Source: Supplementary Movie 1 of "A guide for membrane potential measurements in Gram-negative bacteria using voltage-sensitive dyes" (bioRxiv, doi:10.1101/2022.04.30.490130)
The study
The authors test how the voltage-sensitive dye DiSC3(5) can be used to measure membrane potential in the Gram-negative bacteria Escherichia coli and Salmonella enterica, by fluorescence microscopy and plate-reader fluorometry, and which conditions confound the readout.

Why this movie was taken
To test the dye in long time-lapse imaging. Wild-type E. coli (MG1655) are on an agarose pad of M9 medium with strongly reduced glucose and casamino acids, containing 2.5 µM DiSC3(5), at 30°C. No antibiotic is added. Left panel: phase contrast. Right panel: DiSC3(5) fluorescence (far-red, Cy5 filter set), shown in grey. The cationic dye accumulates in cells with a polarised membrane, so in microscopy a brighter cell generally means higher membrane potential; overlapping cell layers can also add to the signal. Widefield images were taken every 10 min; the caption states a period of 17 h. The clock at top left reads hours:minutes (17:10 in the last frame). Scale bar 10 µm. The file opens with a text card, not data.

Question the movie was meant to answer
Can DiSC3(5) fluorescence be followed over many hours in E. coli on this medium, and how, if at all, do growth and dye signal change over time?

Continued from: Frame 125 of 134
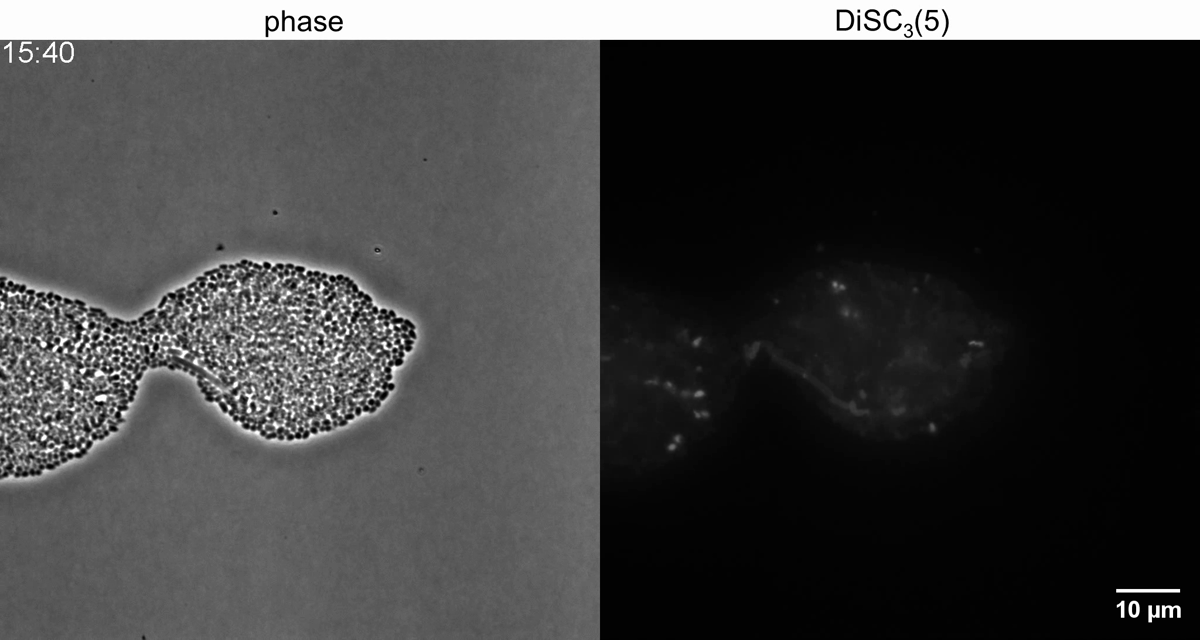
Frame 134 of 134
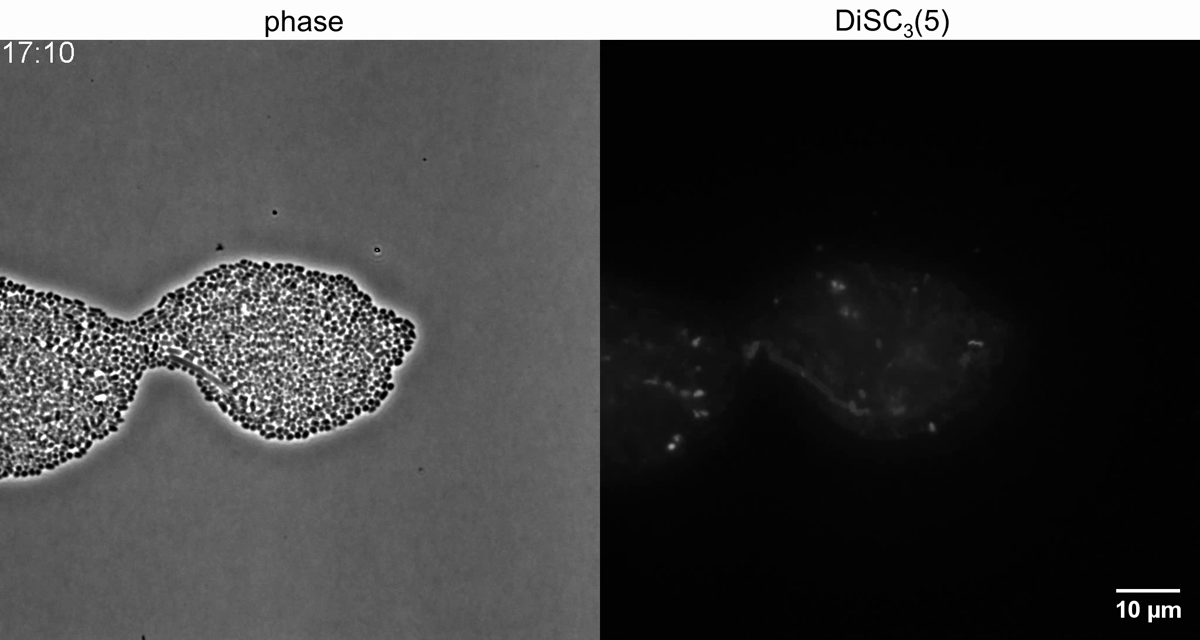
The starved colonies stay in the same non-growing state to the end. Over this last 90 min, outline and short, phase-dark rim rods hold still, and the faint DiSC3(5) glow dims only slightly. The flank band and most compact spots persist, while the newer edge-colony spot gains about another third, and a rod in the central colony starts to brighten after about 16:30. Several spots, including this rising one, lie on or beside phase-dark rods, and one lies beside a pale patch that may be a gap or a lysed cell. Late dye uptake is therefore not simply a sign of emptied cells, but renewed polarisation and damage that exposes binding sites remain unresolved.

Across the movie, the cells grow for about eight hours with dye present, then lose most of it as expansion stops and the rods divide without regrowing, so staining can be followed over many hours on this medium. The rims dim too, so the fall is not just a stacking effect. Carbon exhaustion with falling potential is the likely cause, but reduced dye entry or stronger efflux fits equally. Full depolarisation with an ionophore or pore-former, and permeability and efflux controls, would be needed to separate them.

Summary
*E. coli* pumps protons out by respiration, leaving its interior negative, and the cationic dye DiSC3(5) accumulates accordingly, provided it passes the outer membrane and efflux. Two founder rods (00:00), equally stained from 00:10, grew with an early doubling time of about 50 min. From about 04:00 cells apparently stacked into a second layer, later probably a third, so the interiors brightened far more than the thin rims and the outline spread more slowly. Expansion slowed further around 07:50–08:10 as the colonies met. DiSC3(5) peaked near 08:00, then fell sharply in both colonies, the rims losing about a fifth every 10 min until 08:40, while the outline nearly stopped moving. Over the same period rods kept dividing without regrowing: by 09:00 the rim held about a fifth more cells, about a quarter shorter and still phase-dark. Such reductive division is known from entry into stationary phase (PMC4717247) and fits starvation without mass lysis. Dye loss was uneven: winding rows of rods stayed bright at 09:00, and many faded in a second drop around 10:00–10:30. After about 11:40 a faint, slowly declining signal remained, apart from a flank band and compact spots still present at 17:10. Carbon exhaustion with falling potential is the likely cause, though neither was measured directly.

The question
The movie answers this partly. It clearly shows that DiSC3(5) can be followed for 17 h: cells stay stained through about eight hours of growth (frames 31–78) and can still be tracked after it stops (frames 80–134). The link in time is also clear, because the signal falls as expansion ends and cells shorten (frames 78–85) and stays low to frame 134. Interior brightening during growth mostly reflects stacking, so the rims are the safer readout, although stray light from the interior also reaches them; they dim too. What the fall means is less certain. Lower potential is likely, but reduced outer-membrane entry or stronger efflux fits equally. There is no depolarised reference, no dye-free growth control and only one field.

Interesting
1. Neighbouring rods lost dye at different times, with bright rows at 09:00 and a second drop around 10:00–10:30. Related cells may share energy state, permeability or efflux capacity, perhaps while using acetate. I am fairly confident of the unevenness, but not of its cause. Lineage tracking with an independent voltage or ATP sensor, and acetate-use (*acs*) or efflux (*tolC*) mutants, would test this.

2. Two things happened on the central colony's flank. A short row regained signal between about 09:10 and 10:00, then faded by about 11:20. Along the same flank, a rod about 11 µm long stayed undivided while its neighbours shortened, and kept a nearly constant low signal to 17:10 as they dimmed. I am moderately sure of the brief recovery and fairly sure of the retention, but of neither cause. Membrane, DNA and permeability stains, then an added protonophore, would help.

3. Most compact spots kept their dye through starvation, and one new spot brightened about fourfold from 13:30 to the end, on or beside a phase-dark rod. They may be damaged cells binding dye independently of voltage, or cells that stayed or became polarised. My confidence in either is low. Propidium iodide, depolarisation and refeeding to look for regrowth would distinguish them.

